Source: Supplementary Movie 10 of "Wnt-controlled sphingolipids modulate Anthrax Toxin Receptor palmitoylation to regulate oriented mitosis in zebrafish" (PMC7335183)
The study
The authors ask whether sphingolipids play a part in how dividing epiblast cells of the zebrafish gastrula orient their divisions. They lower sphingolipid synthesis by targeting sptlc1, which encodes a subunit of serine palmitoyltransferase, the first enzyme of the de novo pathway.

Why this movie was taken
It is one of a set comparing sptlc1 mutants, morphants and controls. Here the embryo received sptlc1 morpholino plus injected sphinganine, a sphingoid base made downstream of that enzyme (0.5 nl of 0.25 µM by the figure legend). Dorsal epiblast cells at shield stage (about 6 h post fertilization) carry the histone marker H2A-GFP, shown in grey, which labels nuclei and chromosomes. Blue double-headed arrows were added by the authors to mark division axes, judged from chromosome separation at anaphase. Single panel, confocal, animal pole up, so the animal-vegetal axis is vertical. Methods give z-stacks every 2 min for about 2-3 h; no clock or scale bar is visible in the frames seen.

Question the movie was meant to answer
How are epiblast divisions oriented relative to the animal-vegetal axis under this treatment?

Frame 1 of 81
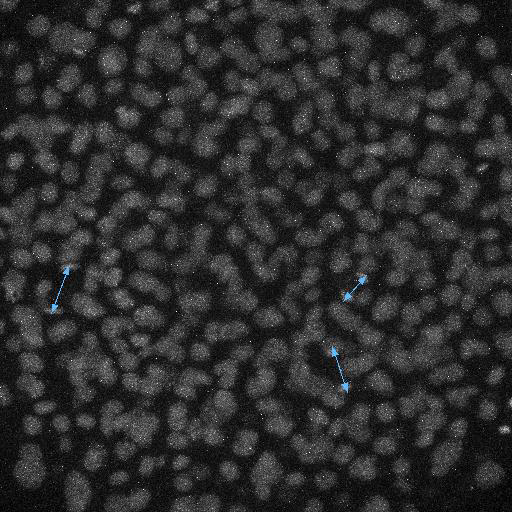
These are dorsal epiblast cells of an early gastrula, packed several layers deep and dividing while epiboly spreads the blastoderm over the yolk. In earlier zebrafish work, dorsal epiblast spindles tend to align with the animal-vegetal axis under Wnt/planar polarity control, with cortical cues and actin thought to act on astral microtubules. Daughters placed along that axis may help the tissue extend.

The sptlc1 morpholino limits serine palmitoyltransferase, the entry step of sphingolipid synthesis. Sphinganine joins the pathway below that step, so cells can acylate it to dihydroceramide and onward to ceramide and complex sphingolipids. The test is whether restoring this supply restores spindle orientation, which would argue that the morphant defect comes from lost lipid product.

Most cells are now in interphase, their H2A-GFP spread through rounded nuclei; merged outlines are probably nuclei overlapping in depth. The authors mark three cells as separating chromosomes, though the arrows largely hide the chromatin. Two axes lie within about 20° of animal-vegetal and the third is tilted about 40°. That leans toward alignment, but three divisions cannot separate a bias from chance, and this movie alone offers no control.

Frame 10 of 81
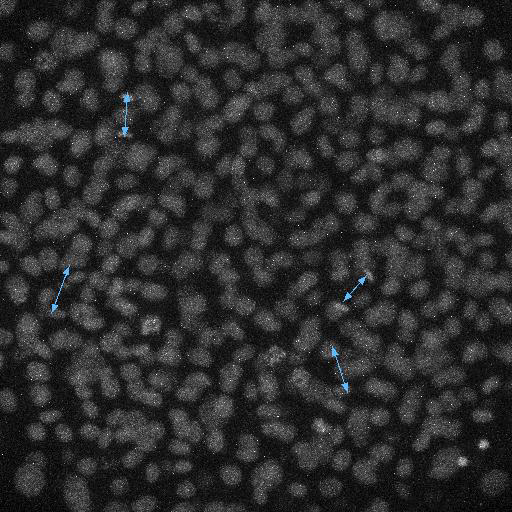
Another epiblast cell has divided almost parallel to the animal-vegetal axis. Its chromatin condensed into a bright plate and then split into two H2A-GFP masses, one toward the animal pole and one toward the vegetal pole, within a few degrees of that axis. The spindle was probably already set before sister chromatids separated.

In the tilted division, the sister chromatin masses have moved further apart along the same roughly 40° line, past the tips of the arrow. This fits late anaphase spindle elongation with no late turn toward the axis. The three original arrows are fixed marks, so they add no new divisions.

Toward the vegetal side, one interphase nucleus has condensed into a compact, bright mass that is still unsplit, so this cell is probably in prometaphase or metaphase. A couple of other nuclei look to be condensing as well, so divisions are not synchronous. The count is now three near-axial divisions and one oblique, consistent with restored alignment but too few to show it.

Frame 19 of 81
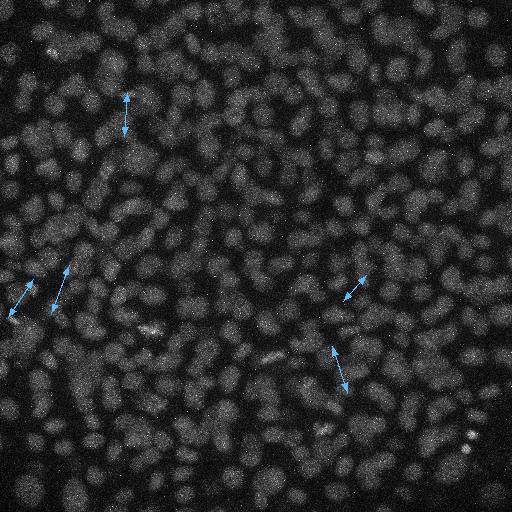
Spindles in two epiblast cells now appear to be choosing their axis before anaphase. Both cells gather condensed chromosomes into metaphase plates, and the spindle should lie roughly perpendicular to each plate. The plate nearer the middle starts steeply tilted and swings to within about 25° of lying across the animal-vegetal axis. The other rocks back and forth, ending nearly perpendicular to that axis. Such turning probably reflects cortical dynein pulling on astral microtubules, though neither is labelled; plate tilt in depth could exaggerate it. A third condensed cell, further vegetal, remains unsplit without a clear trend.

A cell beside the earlier marked division has separated its chromatids along a line about 30° off axis, and they move apart without turning. This supports orientation being set mostly before anaphase. The tally is now three near-axial divisions and two moderately oblique ones, with none transverse: still a lean toward alignment, not proof of sphinganine rescue.

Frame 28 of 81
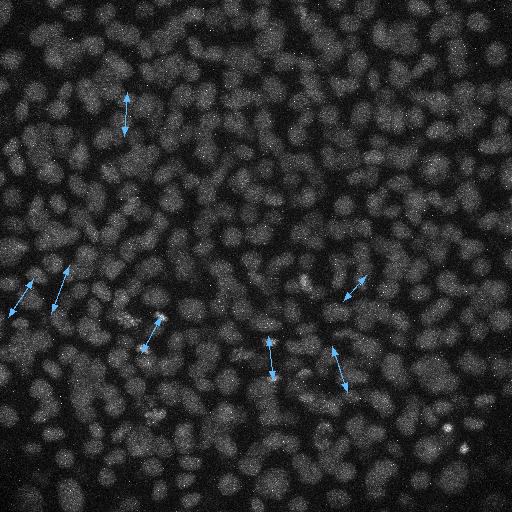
Two epiblast cells that held metaphase plates have now entered anaphase, and both spindles shifted again first. The cell nearer the middle, whose plate had been about 20–25° off, separated its chromatids only about 7° from the animal-vegetal axis, so its spindle corrected toward that axis. The other had looked nearly aligned, but its plate tipped away and its chromatids parted about 30° off axis, so that earlier apparent alignment was a passing state. Cortical pulling on astral microtubules probably turns spindles through metaphase. Once apart, each pair turned by no more than about 15°.

A third cell, toward the vegetal side, turned much further. Its plate lay almost along the animal-vegetal axis, implying a nearly transverse spindle, then tipped over within a few frames, and its chromatids have now parted about 10° off axis. This looks like directed rotation late in metaphase, although tilt in depth could contribute. The further vegetal condensed cell is splitting too, its chromatin opening into two masses close to the axis. Neither carries a mark yet.

Several other cells keep condensed, unsplit chromosomes, one still changing tilt. The marked tally is four divisions within about 20° and three at roughly 30–40°, with none transverse. This continues to fit partial-to-good alignment under sphinganine, but needs the morphant comparison.

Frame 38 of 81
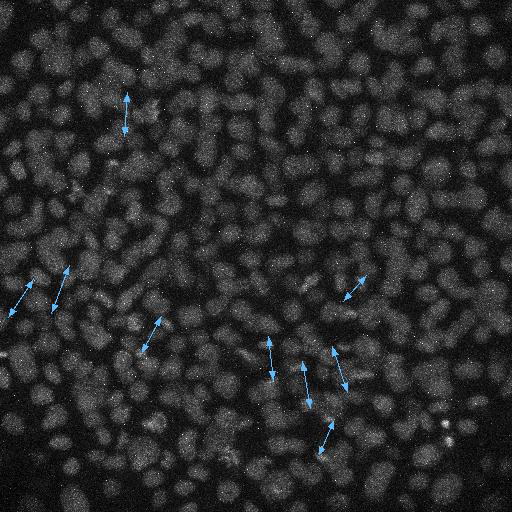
The two near-axial anaphases on the vegetal side have run on, and both now carry marks, about 10° and 22° off the animal-vegetal axis. Their sister chromatid masses moved apart within roughly 10–15° of those lines, fitting an orientation set mostly before separation. Toward the animal side, another cell's oblique plate loosened and split into two H2A-GFP masses about 10–15° off axis; it has no mark yet. Around the earlier 30° division, the chromatin of both daughters dims, so their chromosomes are probably decondensing in telophase.

In a cell between the marked divisions, the metaphase plate turns from nearly parallel to the animal-vegetal axis to clearly oblique. The implied spindle therefore swings from almost transverse to roughly 30–50° off, moving toward the axis but not yet committed. A second plate does the opposite: it lay nearly across the axis and has tipped about 40° away. Other condensed cells have no readable division axis, so I leave them uncounted.

Six marked divisions now lie within about 25° and three at 30–40°. Random planar axes would put all nine within 45° only about once in 500, so a bias looks real here, assuming representative marking. Attributing it to sphinganine still requires the morphant comparison.

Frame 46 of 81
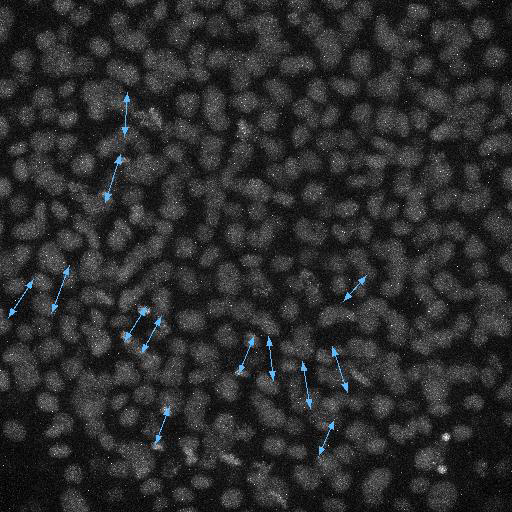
Four more marked epiblast divisions have separated their chromatids with spindles biased toward the animal-vegetal axis: their axes lie about 18°, 20°, 22° and 33° off it. One of them held an oblique metaphase plate implying a spindle about 40° off. Its chromatin then rounded up and parted at about 30°, and the sister masses settled near 20° as they moved apart, so part of the correction came at and just after anaphase onset. In the 33° division, the two H2A-GFP masses move apart along nearly the same line throughout, next to the earlier 29° division and almost parallel to it.

The cell between the marked divisions that had begun with a nearly transverse spindle keeps turning. Its plate swings from oblique to almost squarely across the axis, then loosens, and its chromatids are starting to part. Correction is not one-way, however: a still-unsplit plate toward the vegetal side has tipped away from near alignment, probably under fluctuating cortical pulls.

Nine marked divisions now lie within 25° and four at roughly 30–40°, with none transverse, which strengthens the bias. All four new axes lean the same way, as do ten of thirteen overall, so a slightly rotated embryo or a local tissue axis may account for some of the deviation. Rescue by sphinganine still needs the morphant comparison.

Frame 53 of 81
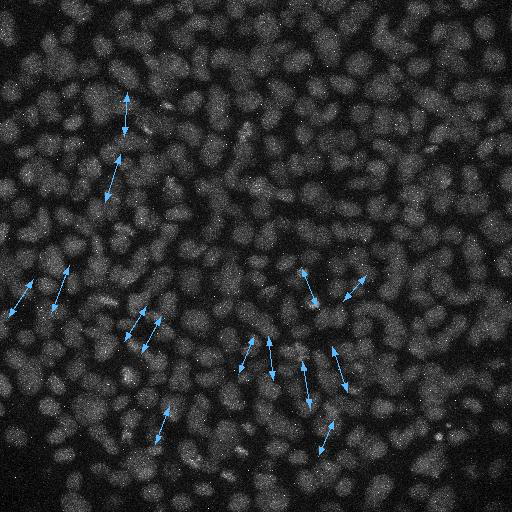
Another epiblast cell, the one whose spindle had turned from nearly transverse, has committed to a near-axial division: its sister chromatid masses parted early in this interval about 24° off the animal-vegetal axis and held roughly that line as they moved apart. Its plate had last lain almost squarely across the axis, so the spindle swung back somewhat at anaphase onset. This axis leans opposite to most earlier ones, slightly weakening the idea that embryo tilt explains the deviations.

At least three unmarked cells have also divided. The vegetal plate that had tipped away levelled again to within about 10°, yet its chromatids parted about 30° off axis, so a nearly aligned plate does not guarantee an aligned division. Near the animal-most marked division, a plate lying close to the axis gave way to two pieces about 40° off, a partial correction from a steep start. A third oblique plate, next to the vegetal marked divisions, split within about 20° of the axis.

Elsewhere, earlier sister nuclei dim as they enter telophase, while another cell forms a plate implying a near-axial spindle. Marked divisions now number ten within 25° and four at 30–40°. The newest mark appeared several frames after its chromatids parted, so the unmarked divisions may simply be waiting for theirs.

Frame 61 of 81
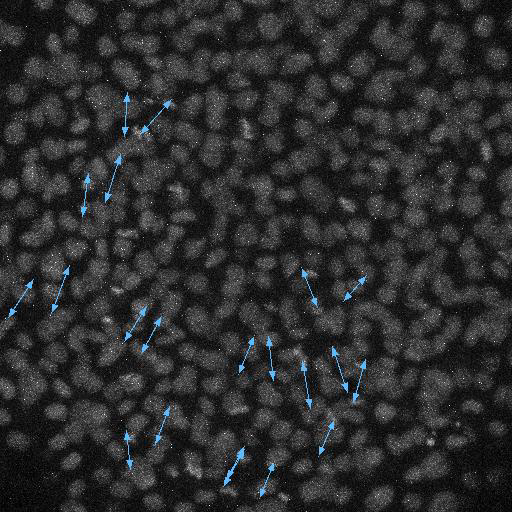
Division is still biased toward the animal-vegetal axis: six more epiblast cells carry marks, at about 6°, 7°, 15°, 22°, 28° and 41° off it. The 15°, 28° and 41° cells had already parted their chromatids before this interval, and their sister masses kept to their earlier lines. The 28° division is drawn twice, so I count it once. The 6° cell was followed through anaphase: its two H2A-GFP masses drew apart almost along the axis without turning.

One plate lying nearly across the axis has since split into two H2A-GFP masses about 19° off it, close to the tilt the plate implied. It is still unmarked. Nearby, a condensed mass widens from roughly axial to more transverse, so its spindle is probably rotating toward the axis. By contrast, a plate on the animal side stays nearly parallel to the axis and unsplit, implying a transverse spindle that may yet correct.

Marked divisions now number fourteen within 25° and six at 27–43°, none transverse. Fifteen of twenty lean the same way, again suggesting a slightly rotated tissue axis. Rescue still needs the morphant comparison.

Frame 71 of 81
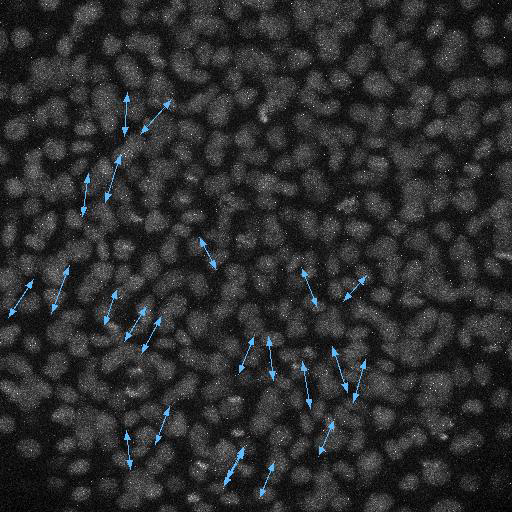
Epiblast cells are dividing more often than the marks suggest: at least seven parted their chromatids in this interval without a mark yet. Four lie toward the vegetal side and one near the middle; these five separated within about 20° of the animal-vegetal axis. One is the cell whose condensed chromosomes kept shifting: its chromatin opened into two bars almost along the axis.

The other two are oblique. The animal-side plate that had stayed almost parallel to the axis, implying a transverse spindle, finally gave way. Within two or three frames its chromatin loosened and two masses appeared, first about 30° and then about 40° off axis. This spindle corrected late and only partway. In the second oblique cell, the plate was already tilted and the chromatids parted along a matching 40° line, so not every spindle corrects before anaphase.

Two divisions gained marks, at about 20° and 28°. The first is the 19° anaphase noted before; its sister masses kept their line and then dimmed, as expected in telophase. For the second I cannot follow a clear plate beforehand, so I rely on the authors' mark. Another condensed plate nearer the animal side changes tilt without splitting, and a new plate at the far edge lies nearly across the axis, implying a near-axial spindle.

Marked divisions now number fifteen within 25° and seven at 27–43°. The bias holds, but rescue still needs the morphant comparison.

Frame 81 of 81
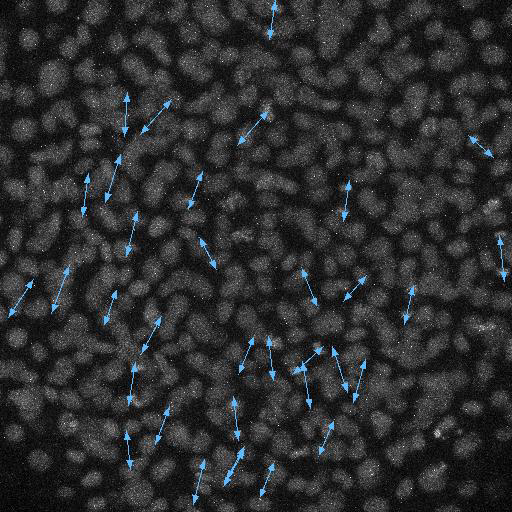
The epiblast cells end the movie with their divisions still clearly biased toward the animal-vegetal axis, though not rigidly tied to it. Twelve divisions gained marks, nine within 25° and three at 42–49°. Seven of the twelve had already parted their chromatids before this interval, including the vegetal pair, whose two H2A-GFP bars moved apart roughly 10–15° off axis. The animal-side cell that had held a transverse spindle is marked at about 42°.

Three cells carried an unsplit plate into this interval and divided near the axis. The plate at the far edge parted within about 6°. A second, toward the vegetal side, parted at about 13°. The animal-side cell whose plate had rocked by 30° or more to either side levelled its plate, then parted about 8° off. By contrast, a cell near the edge kept a steep, oblique plate and divided about 49° off, leaning the opposite way to most. Such cells suggest that cortical guidance biases spindles without fixing them.

Six marks appear only in the last frame, but in four of those divisions the chromatids could be seen moving apart beforehand along roughly the marked line. One earlier 32° mark is removed.

Counting that one, 24 of 34 lie within 25° and none is close to transverse. Random planar axes would very rarely give this. It fits sphinganine restoring a lipid product needed for orientation, but only the morphant comparison can show rescue.

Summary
Epiblast cells of this sphinganine-treated sptlc1 morphant divided asynchronously and mostly along the animal-vegetal axis. If each frame is one 2-min stack, the movie lasts about 160 min. But some plates held 18–20 frames, which would be almost 40 min, whereas zebrafish blastula cells pass from metaphase to the next interphase in about 8–10 min (PMC4351100). The true interval may be shorter, so I give frames.

H2A-GFP shows each cell condensing its chromosomes, forming a plate and parting sister chromatids. Several spindles turned through metaphase. Three began nearly transverse, judged by their plates: two ended about 10° and 22° off the axis (frames 16–28 and 26–48), and one reached only about 42° (frames 44–71). After separation, most sister pairs turned by 15° or less, so orientation is largely set by early anaphase. Cortical pulling on astral microtubules probably turns the spindle, but neither is labelled.

Marked divisions rose from 3 (frame 1) to 13 (frame 46), 20 (frame 61) and 33 (frame 81), often lagging chromatid separation by several frames. One earlier mark disappeared, making 34 in total. Sphinganine enters below the enzyme the morpholino targets, so cells could convert it to ceramide and complex sphingolipids. The movie does not show that conversion, nor which lipid acts.

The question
Under this treatment, divisions are biased toward the animal-vegetal axis. By my measurements, 24 of 34 marked axes lie within 25° of it, where random planar axes would give about 9 or 10. The other ten lie at roughly 27–49°, and none is near transverse. Frames 46, 61 and 81 show this best.

The movie clearly answers how the marked divisions are oriented in this embryo. It answers only partly whether sphinganine rescues orientation: it shows one embryo and projected axes chosen by the authors. Two companion movies show that such marks can come out either way: in Movie 8 about two-thirds lie within 25°, while in Movie 9 about half lie beyond 45°. I do not have their treatment labels, so I cannot name them control or morphant.

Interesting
1. Spindle turning was large but unreliable. Two plates looked aligned to within about 10°, then the cells divided 22–30° off, while nearly transverse spindles corrected by 40–80° late in metaphase. Guidance may act in bursts on a fluctuating spindle rather than lock it. Moderately sure; plate tilt in depth could mimic turning. Test: image spindle poles and membrane in 3D every 10–20 s, with and without sphinganine.

2. About 25 of 34 axes lean the same way: 17 of 20 on one lateral half of the field, 8 of 14 on the other, a difference that could be chance. Nuclei drift inward from both sides, and vegetal ones move roughly six times as far vegetally as animal ones, so the tissue is narrowing and lengthening. Axes may follow a local tissue axis rather than the image vertical, though embryo tilt is possible. The skew is fairly sure, its cause is not. Test: measure angles against a labelled midline and local flow in several embryos.

3. Two small, round, very bright H2A-GFP bodies near the vegetal side can be followed from about frame 10 to 49 without forming a plate; one then disappears and small fragments lie near the other. They move past neighbouring nuclei. They are probably pyknotic remains of dying cells; in zebrafish embryos, surface epithelial arms push and disperse apoptotic bodies (PMC13522565). A link to sphingolipids is a guess, and no death marker is present. Test: a live caspase-3 reporter or annexin V, counted in control, morphant and sphinganine-treated embryos.

